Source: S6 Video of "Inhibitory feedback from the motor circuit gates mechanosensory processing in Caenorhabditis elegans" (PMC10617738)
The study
The authors track many freely crawling young adult worms on agarose plates and automatically shine light on individual animals according to their current behaviour. They ask how what a worm is doing at that moment affects its response to activation of touch neurons.

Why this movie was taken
It is an example of one worm (strain AML499, grown with all-trans retinal) given two perturbations at once. Red light activates the gentle-touch neurons (Chrimson); blue light inhibits the turning-associated neurons RIV, SMB and SAA (gtACR2). Both are delivered together to the whole body, triggered by computer detection of turn onset; the methods list 3 s stimuli, red 60 and blue 180 µW/mm². Single panel: worm grey-white on black; green dot, head; green line, body centreline; yellow line, path of a mid-body point over the past 10 s; purple, area lit by red and blue light. The word at top left appears to be a behaviour label. The view seems to follow the worm. No clock or scale bar is visible in the frames supplied; frame interval not stated.

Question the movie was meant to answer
What does the worm do when its touch neurons are activated and RIV, SMB and SAA are inhibited together at turn onset?

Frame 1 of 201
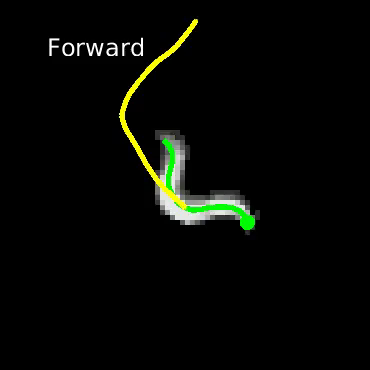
This young adult worm is crawling forward, its undisturbed state before any stimulus. The head leads, and the mid-body track of the past 10 s trails behind as one smooth curve without doubling back, so there is no sign of a recent reversal. The deep mid-body bend with shallower bends toward head and tail fits the crawling wave, in which dorsal and ventral body-wall muscles contract alternately, driven by motor neurons. The "Forward" label agrees, and no stimulation area is drawn.

From other work, forward drive comes largely through AVB and PVC interneurons, and reversal through AVA, AVD and AVE. Gentle-touch neurons feed both: anterior ALM and AVM favour backing, posterior PLM favours acceleration. Whole-body Chrimson activation should depolarise both groups, and in forward-moving worms it often causes reversal. RIV, SMB and SAA shape head and neck bending during turns; gtACR2, a light-gated chloride channel, should silence them.

The experiment asks whether turning circuitry gates the touch response. If these neurons normally suppress touch-evoked reversal during a turn, silencing them at turn onset should let the worm back up; if not, it may simply carry on turning or moving forward. The neurons themselves are not imaged, so posture and path are the only readout.

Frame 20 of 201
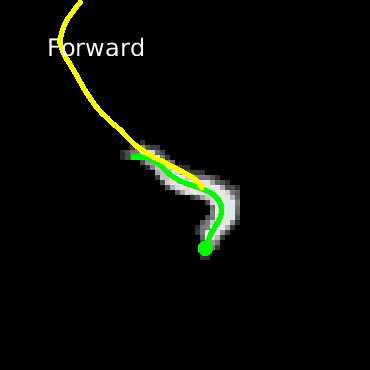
The worm keeps crawling forward, then begins to bend its front end much more deeply, possibly the start of a turn. First, the deep mid-body bend slides back toward the tail and flattens as the body advances. This head-to-tail wave is what forward crawling requires: motor neurons pass each bend backward along the muscles, pushing the worm ahead.

The head then swings to the opposite side from that earlier bend, and by the current frame the front of the body is sharply hooked, with the head pointing across the former line of travel. The mid-body track does not double back, so no reversal preceded this bend.

The label still reads "Forward" and no illuminated area is drawn, so this bending appears spontaneous, with RIV, SMB and SAA not yet inhibited. They probably help deepen it, but an unusually large head swing remains possible. Dorsal and ventral sides cannot be told apart here.

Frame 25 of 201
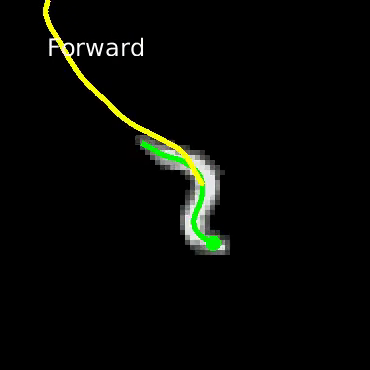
The worm is still crawling forward and has passed its deep front bend back into the mid-body instead of tightening it into a turn. The head straightens first, then swings across to the opposite side, so the front of the body now carries a fresh opposite bend ahead of the older one. The tail follows, and the mid-body track runs smoothly around the corner without doubling back.

This weakens my earlier suggestion that a turn was starting: the hook now looks more like a large half-cycle of the crawling wave that also redirected the path. Head motor circuits, probably including SMB, switch contraction from one side to the other, while body motor neurons carry the previous bend tailward, perhaps helped by stretch-sensitive coupling described in other work.

The "Forward" label persists and no stimulation area is drawn, so this quick recovery from a deep bend is unstimulated behaviour, useful as this worm's own baseline.

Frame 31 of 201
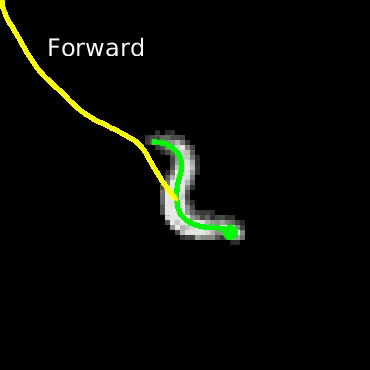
The worm keeps crawling forward, carrying two opposite bends toward its tail. The older bend passes from the mid-body into the tail region, which curls around it as the tail catches up. The newer bend grows deeper and moves back out of the neck, while the head reaches ahead, almost straight by the current frame and nearly at a right angle to the mid-body. The mid-body track lengthens without doubling back, so the wave is still producing forward thrust.

This supports the crawling-wave reading over a turn. I earlier said the previous bend had redirected the path, but the opposite bend now steers the head back, so it may have been only one side of a deep weave. The forward circuit, probably including AVB and the B-type motor neurons, is presumably still dominant.

With the label still "Forward" and no illuminated area drawn, the touch neurons and RIV, SMB and SAA remain unperturbed, and turn onset has not been detected despite these strong bends.

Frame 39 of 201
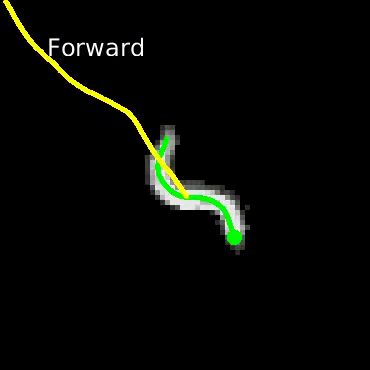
The worm completes another half-cycle of its crawling wave and is still driving forward. The head swings back toward the side of the oldest bend, starting a new anterior bend that deepens and moves into the neck. The bend ahead of mid-body meanwhile passes into the posterior half, and the oldest one runs out through the tail, which uncurls. Neighbouring segments therefore bend to opposite sides, as expected when dorsal and ventral muscles alternate along the body.

The mid-body keeps advancing along the same overall diagonal without doubling back. This supports the weave reading: successive opposite bends largely cancel, preserving the heading. Head motor neurons, probably including SMB and SAA, switch the bending side, while B-type motor neurons likely carry each bend tailward.

The "Forward" label and absent illuminated area mean that neither the touch neurons nor RIV, SMB and SAA have been perturbed; the new head bend alone is not evidence of turn onset.

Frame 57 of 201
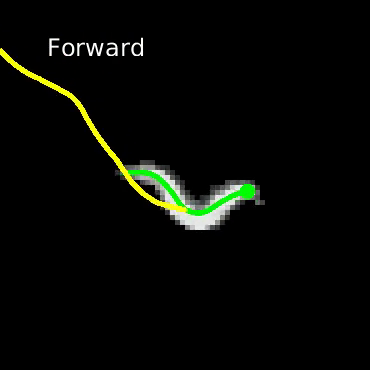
The worm completes another half-cycle of its forward crawling wave, still without stimulation. Its head first straightens, then swings to the side opposite the neck bend. This starts a new anterior bend, which deepens and travels back to mid-body. The former neck bend passes into the posterior half, while the bend ahead of it unwinds through the tail. By the current frame the head is levelling off, perhaps beginning the next switch of side.

Head motor circuits probably set each new bend, with B-type motor neurons passing it tailward. The mid-body track veers toward the new head direction without doubling back, so the worm is steering within forward crawling, and later swings may cancel the change. The posterior body does not quite retrace that track, suggesting some sideways slip on the agarose, unless the track is smoothed.

This deep bend, like the earlier ones, stays labelled "Forward" and triggers no light, adding to the baseline before the touch neurons are activated.

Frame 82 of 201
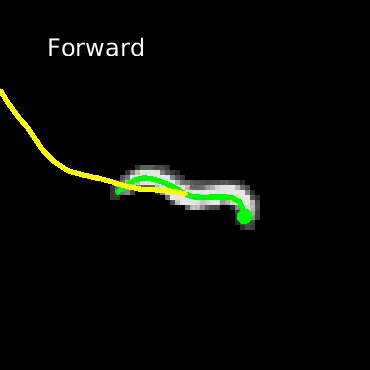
The worm continues forward through about a full wave cycle, then bends its head much more sharply than its neck and body. The head swings across to start a new bend, and that bend travels through mid-body into the posterior half, while the deep mid-body bend from before runs out through the tail. The mid-body advances steadily without doubling back, and its track straightens, so the last veer settled into a new heading rather than being cancelled.

The next, opposite neck bend is cut short. The head reverses side soon after making it, leaving that bend shallow and nearly flat as it moves back. The head is now hooked almost at right angles to a fairly straight anterior body. Head motor circuits, perhaps including SMB, SAA and RIV, have probably prolonged contraction on one side, as at the start of a turn. A brief exploratory head swing could look the same, and an earlier hook became ordinary crawling.

The "Forward" label and absent illumination mean this hook is still unperturbed behaviour.

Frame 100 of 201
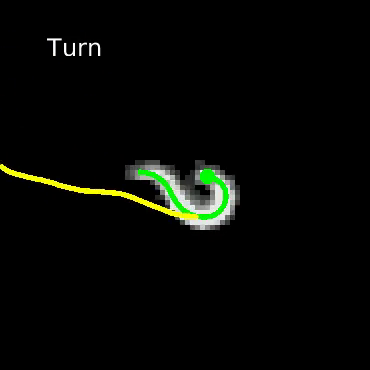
The worm now makes a real turn, curling its front half until the head points back toward the tail. It does so on the side opposite the hook I had flagged as a possible turn start; that hook instead relaxed into an ordinary bend and passed into the posterior half. The head then switched sides and, rather than switching back, kept tightening as the bend spread to mid-body. Head and neck muscles on one side probably stay contracted, driven by motor neurons including RIV, SMB and perhaps SMD, while the body wave feeds the bend backward.

The mid-body still advances without doubling back, so this turn arises directly from forward crawling, not after a reversal. In other work such deep turns are usually ventral, partly through RIV, but the side is not resolvable here.

The label has changed to "Turn", yet no illuminated area is drawn. The turn therefore appears to have begun spontaneously, with RIV, SMB and SAA still uninhibited and the touch neurons not yet activated.

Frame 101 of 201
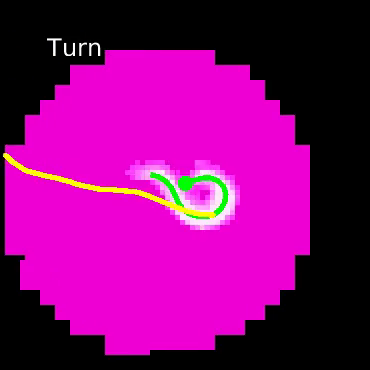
The combined stimulus has now reached this worm mid-turn: the illuminated area covers it from head to tail, about one second (six frames) after the "Turn" label first appeared without light. This supports the reading that the turn began spontaneously and triggered the stimulus. The delay means the light meets a turn already well developed. In earlier work on such a system, a live measure of body compactness triggered the light, with a stricter classification of turns made afterwards (PMC8827482), so label and trigger probably do not share one criterion.

Red light should now be opening Chrimson in the touch neurons, depolarising anterior ALM and AVM and posterior PLM, while blue light opens gtACR2 chloride channels that should silence RIV, SMB and SAA. The signal must still pass through interneurons and motor neurons to muscle.

The worm shows no clear response yet. Its front half remains curled back toward the tail, the posterior keeps its opposite bend, and the mid-body track does not double back. The drawn head has jumped inward, but the body outline barely changed, so this is probably a tracking mismatch rather than a tightening turn. The existing muscle contraction is probably still holding the curl.

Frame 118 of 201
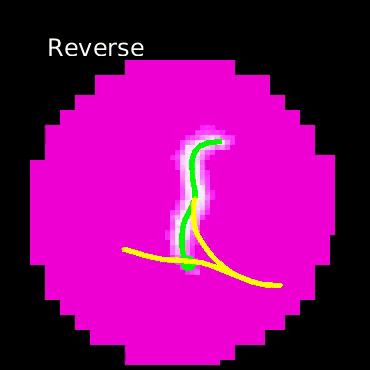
The worm abandons its turn and backs up while the light is still on. The label reads "Reverse" two frames after illumination appears. One frame later the curl starts to open and the mid-body track doubles back for the first time; by about one second into the light the front half has straightened. The tail now leads. It bends sharply aside, and that bend travels forward through mid-body to the neck, drawing the head round onto the new path nearly at right angles to the old one. A shallow opposite bend follows it, and by the current frame the tail is bending sharply again to the first side, so the reversal wave is being sustained.

This tail-to-head wave suggests that AVA and the A-type motor neurons have taken over, with ALM and AVM input probably outweighing PLM. Silencing RIV, SMB and SAA may have lifted a brake on touch-evoked reversal. It is less likely to have undone the curl by itself: in the study's companion example of inhibition alone, that worm completed its turn. This fits the gating idea, but one worm cannot prove it: touch activation alone might sometimes interrupt a turn.

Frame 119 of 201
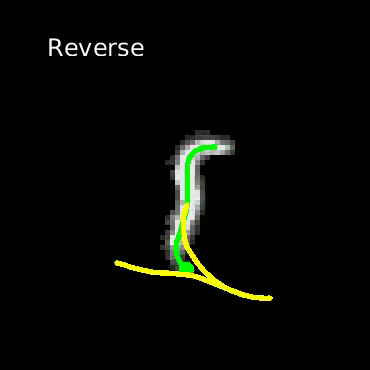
The stimulus has just ended, but the worm is still backing up. The illuminated area is gone, the label still reads "Reverse", and the mid-body has moved slightly farther from the point where its track doubled back. The tail still leads with the same sharp bend, and overall posture has barely changed.

If the 18 lit frames are the stated 3 s, each frame lasts about one-sixth of a second; the 10 s track also spans close to 60 frames. The reversal therefore appeared roughly half a second after light onset, which fits a fast touch-evoked response.

Both channels should now close quickly, ending the imposed drive to the touch neurons and releasing RIV, SMB and SAA from inhibition. In other work, worms paralysed through GtACR2 moved normally again within 1 s of light-off (PMC6536681). The reversal circuit, probably including AVA, may hold its own activity for a while. One frame cannot separate that persistence from simple muscle lag. The released turning neurons could now help end the reversal, but no new turn is visible yet.

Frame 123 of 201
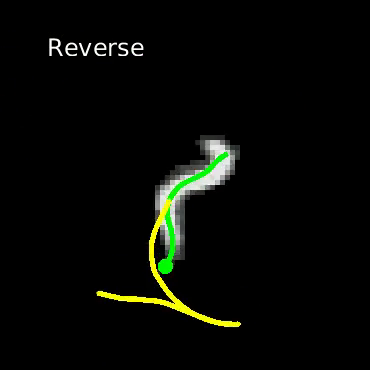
The worm keeps reversing after the light has gone, and it is generating new backward movement rather than coasting to a stop. The sharp bend near the tail travels forward to mid-body, while the tail tip swings to the other side and starts the next, opposite bend. The mid-body moves farther back along its new path, and the label still reads "Reverse".

A fresh tail bend about two-thirds of a second after light-off, using my inferred frame interval, makes simple muscle lag a poor explanation. AVA and the A-type motor neurons probably remain active, alternating dorsal and ventral contraction from the tail. Whether interneurons sustain this themselves or lingering touch-neuron signalling still feeds them cannot be told from posture.

RIV, SMB and SAA should by now be free of inhibition, yet the front of the body stays fairly straight, without a new curl. Their release therefore has not promptly stopped this established reversal.

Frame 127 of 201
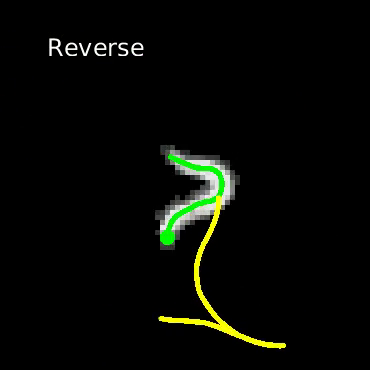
The worm carries its reversal through another part of the wave cycle. The fresh bend that began at the tail tip grows into a deep fold and moves forward to about mid-body, while the opposite bend ahead of it passes through the neck toward the head. The tail still leads, now pointing well to one side of the earlier backward path, and the mid-body keeps moving back as the label still reads "Reverse".

This orderly tail-to-head travel, well over a second after light-off by my inferred frame interval, strengthens the case for a self-sustaining reversal state. AVA and the A-type motor neurons probably still drive it, although residual touch-neuron signalling remains possible. The fold may be deep simply because one side contracts strongly, and it also redirects the retreat.

The head and neck show no new tight curl, so the released RIV, SMB and SAA have not yet produced a visible turn. The present fold came from the tail, unlike the head-led turn that triggered the light.

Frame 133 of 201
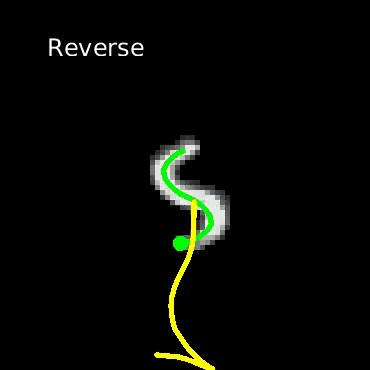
The worm is still backing up and completes about another half-cycle of its reversal wave. The tail swings back to the other side and curls into a new bend, while the deep fold passes from mid-body into the front half. The older opposite bend runs out through the head, which straightens and then hooks in the fold's direction. The mid-body keeps retreating along much the same overall line, so I overstated how far the fold would redirect the worm: it now looks like one side of a backward weave.

This is over two seconds after light-off by my inferred frame interval, with the label still "Reverse", so the rhythm outlasts the imposed drive. AVA and the A-type motor neurons probably sustain it, alternating dorsal and ventral contraction.

The curved front resembles turn onset, but its bend arrived from behind. RIV, SMB and SAA, presumably active again, may shape the head, yet no head-led turn is evident.

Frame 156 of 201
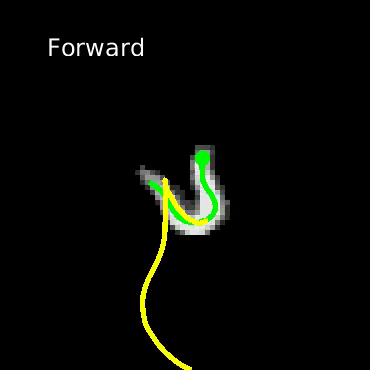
The worm ends its reversal, resumes forward crawling and swings its head round into a new direction. The change starts with a near-pause: the head uncurls from its hook, then posture barely changes as the label switches to "Forward", a little over three seconds after light-off by my inferred frame interval. The mid-body track then doubles back a second time, and the remaining posterior bend runs out through the tail, showing that the wave again travels head to tail. AVA drive has probably fallen, letting AVB and the B-type motor neurons take over.

The front body straightens, then the head curls to the opposite side from its earlier hook. This head-led bend deepens and moves back to about mid-body, leaving the head pointing roughly along the former retreat. In other work, reversals often end in such reorienting turns, with RIV, SMB and SAA contributing. They have probably recovered, but posture cannot prove it. The label stays "Forward", and no new light appears.

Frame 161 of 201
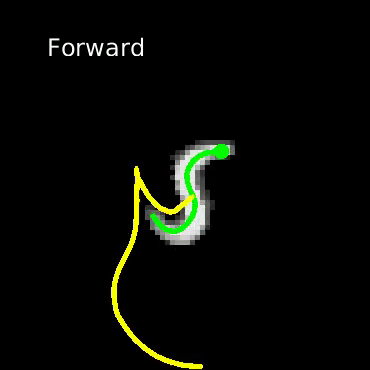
The worm is crawling forward again with a full wave, and its head has already switched sides. The nose deflects first, then the neck bends opposite to the deep curve behind it, giving the body an S shape. That deep curve passes from mid-body into the posterior half and the tail is drawn in around it, while the mid-body track rounds the corner without doubling back. Head motor circuits, probably including SMB and SAA, are alternating sides, and AVB with the B-type motor neurons likely carries the bends tailward.

The corner supports the reading of a reorienting turn: within about two seconds the mid-body's heading changed by roughly 95 degrees, whereas before the stimulus no bend changed it by more than about 50 degrees in that time. The turn stayed open, however. The quick counter-bend ended it without a closed curl, and the label never left "Forward". The mid-body now moves obliquely to its retreat line, although the head points nearly across it.

About seven seconds after light-off by my inferred interval, this reorientation and the renewed side-to-side head bending suggest that RIV, SMB and SAA inhibition leaves no obvious lasting steering defect, although posture cannot show their activity.

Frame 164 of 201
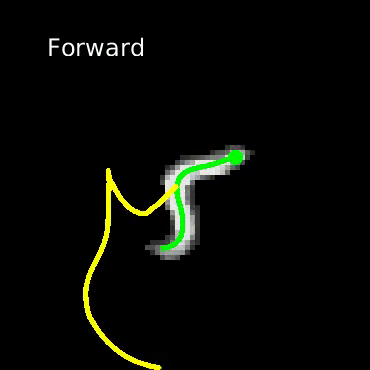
The worm keeps crawling forward, moving both bends of its S toward the tail within about half a second by my inferred frame interval. The deep posterior curve runs out into the tail, which is drawn in and shortens to a small hook, while the neck bend moves back to just ahead of mid-body. The head straightens and extends to the side of the old retreat path, and the mid-body advances without doubling back. B-type motor neurons, probably driven by AVB, are likely passing contraction from segment to segment, alternating dorsal and ventral muscle.

The front is now nearly straight, with at most a hint of bending the other way at the nose, so head motor circuits may be about to switch sides again. The neck bend has travelled back rather than tightening into a curl, which supports the ordinary-wave reading over a new turn. With the label still "Forward" and no light, the worm's locomotion looks much like its pre-stimulus baseline.

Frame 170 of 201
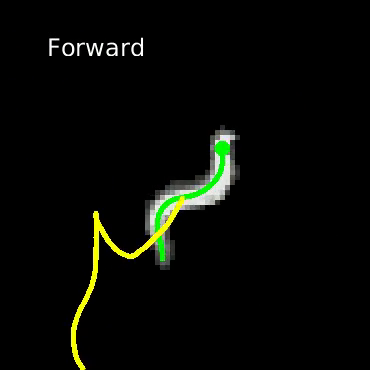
The worm makes the head switch I anticipated and carries on with its forward wave. The nose deflects first. Within about half a second, by my inferred frame interval, the head has swung to the side opposite the older neck bend. Over the next half second the new bend broadens and spreads back through the neck, the older bend moves into the posterior half, and the tail hook straightens as its bend runs out. This fast head switch followed by slower tailward travel suggests that head motor circuits, probably including SMB and SAA, set the side, while B-type motor neurons under AVB drive pass it along.

The mid-body track curves gently toward the new head direction without doubling back. The worm therefore keeps the oblique heading it took after its reorienting bend, partly along the direction of retreat.

More than eight seconds after light-off, the continued alternation and "Forward" label further support recovery of ordinary crawling, with no tight curl or renewed reversal.

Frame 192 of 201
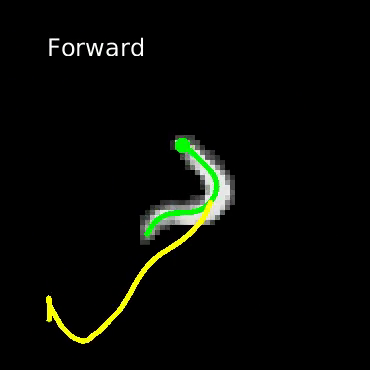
The worm keeps crawling forward and completes about one more wave cycle, finishing with a deep bend that steers it toward its earlier line of retreat. The head first bends away from that side. It then switches back within about two-thirds of a second by my inferred frame interval, and this second bend deepens as it travels through the neck to mid-body. The bends ahead of it run out through the tail, and the mid-body advances without doubling back.

Head motor circuits, probably including SMB and SAA, have held one side longer than in the preceding swing. This could be the start of a turn, but the front stays straight instead of curling and the label remains "Forward", so a deep half-cycle of the wave fits better.

The 10 s track still includes the end of the reversal, which agrees with my inferred timing. About twelve seconds after light-off, forward drive, probably AVB and the B-type motor neurons, still dominates.

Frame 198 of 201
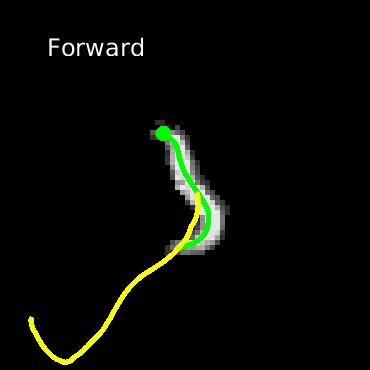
The worm keeps crawling forward and passes its deep bend into the posterior half instead of curling into a turn, which supports the ordinary-wave reading. Over about one second, by my inferred frame interval, the tail is drawn in around that bend and its small opposite bend runs out. The mid-body rounds the corner without doubling back, so B-type motor neurons under AVB drive are probably still passing contraction tailward.

The head switches sides quickly, leaving a shallow counter-bend in the front body. By the current frame the nose has tipped back the other way. Head motor circuits may be cutting this half-cycle short, as before the stimulus, but a brief exploratory nose movement is equally possible.

The posterior body swings wide of the mid-body track, again suggesting sideways slip unless the track is smoothed. About thirteen seconds after light-off, the worm remains in forward crawling with no renewed reversal, so the combined perturbation appears to have caused a temporary switch in behaviour.

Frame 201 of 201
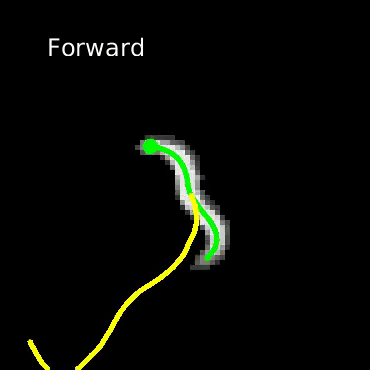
The worm turns its nose tip into a real new bend and keeps its forward wave going to the end of the movie. Within about half a second, by my inferred frame interval, the head and neck curve progressively to the same side as the deep posterior bend. The shallow counter-bend settles near mid-body, while the deep bend runs out through the tail, which swings in. The persistence and spread make a brief exploratory nose movement, which I had left open, less likely. Head motor circuits, probably including SMB and SAA, have switched side early, and B-type motor neurons likely carry each bend tailward.

With the "Forward" label and no light, nothing here yet amounts to a turn. Overall, this worm went from spontaneous turn to reversal under combined light, then back to forward crawling. That is consistent with turning neurons restraining touch-evoked reversal, but one worm without single-stimulus controls cannot establish it.

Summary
Times assume about one-sixth of a second per frame: 18 lit frames span the stated 3 s, and the 10 s track spans about 60 frames. This young adult first crawled forward for about 16 s (frames 1–94). Opposite bends travelled from head to tail, probably driven by AVB and B-type motor neurons, with head motor circuits switching the bending side. Several deep bends relaxed into ordinary crawling. From frame 95 the worm was labelled as turning, and its front half curled toward the tail spontaneously. About 1 s later, from frame 101, light should have depolarised the touch neurons while silencing RIV, SMB and SAA. About half a second after light onset the curl began to open and the worm backed up, with the tail leading and bends now travelling tail to head, as expected if AVA and A-type motor neurons took over. Light ended at frame 119, but the reversal continued for roughly 3 s more. After a near-pause the worm made a deep, open bend that changed its heading by about 95 degrees, then crawled forward to frame 201, about 33 s into the movie.

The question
This worm abandoned its turn and made a long reversal. The movie answers clearly what this animal did: frames 95–100 show the turn, frame 101 the light arriving, and frames 104–118 backing under light. Frames 119–136 show backing after light-off, and from about frame 143 forward crawling had resumed.

It only partly addresses why. In population studies, touch-neuron activation evokes reversals less often during turns than during forward crawling, but a more responsive strain showed a weaker effect (PMC8827482). The result fits the idea that RIV, SMB and SAA normally provide that restraint. The study's companion examples agree: a worm with touch activation alone at turn onset, and another with inhibition alone, each completed its turn, while AVA activation aborted one. These are single animals of other strains, and their turns followed a reversal whereas this one arose from forward crawling. This movie has no no-retinal control. Blue light may also excite Chrimson or trigger light avoidance, and some turning worms might reverse to touch activation alone.

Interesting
1. The reversal outlasted the light by about 3 s, with new tail bends arising (frames 119–136). The reversal circuit may sustain itself, or touch-neuron signalling may linger. I am confident of the persistence, not its cause. Imaging AVA calcium, or silencing AVA at light-off, would test this.

2. The worm backed up roughly twice as fast as it had crawled forward while the light was on, but only about 1.4 times as fast afterwards (mid-body path, frames 107–118 and 119–134). The first part might reflect an escape-like state, or a touch drive that fades when light ends. I am moderately sure of the ratios, assuming constant magnification. Comparing spontaneous and evoked reversals, and varying light duration, would test it.

3. The reversal ended in a near-pause and a deep U-shaped bend that reoriented the worm by about 95 degrees, about twice the largest pre-stimulus change over the same time, yet it never closed into a curl or gained a "Turn" label (frames 137–161). In other work, long reversals often end in tighter turns. Incompletely recovered turning neurons could explain the open bend, but chance is equally plausible. Scoring reversal endings in many worms with and without blue light, and imaging RIV afterwards, would test it.

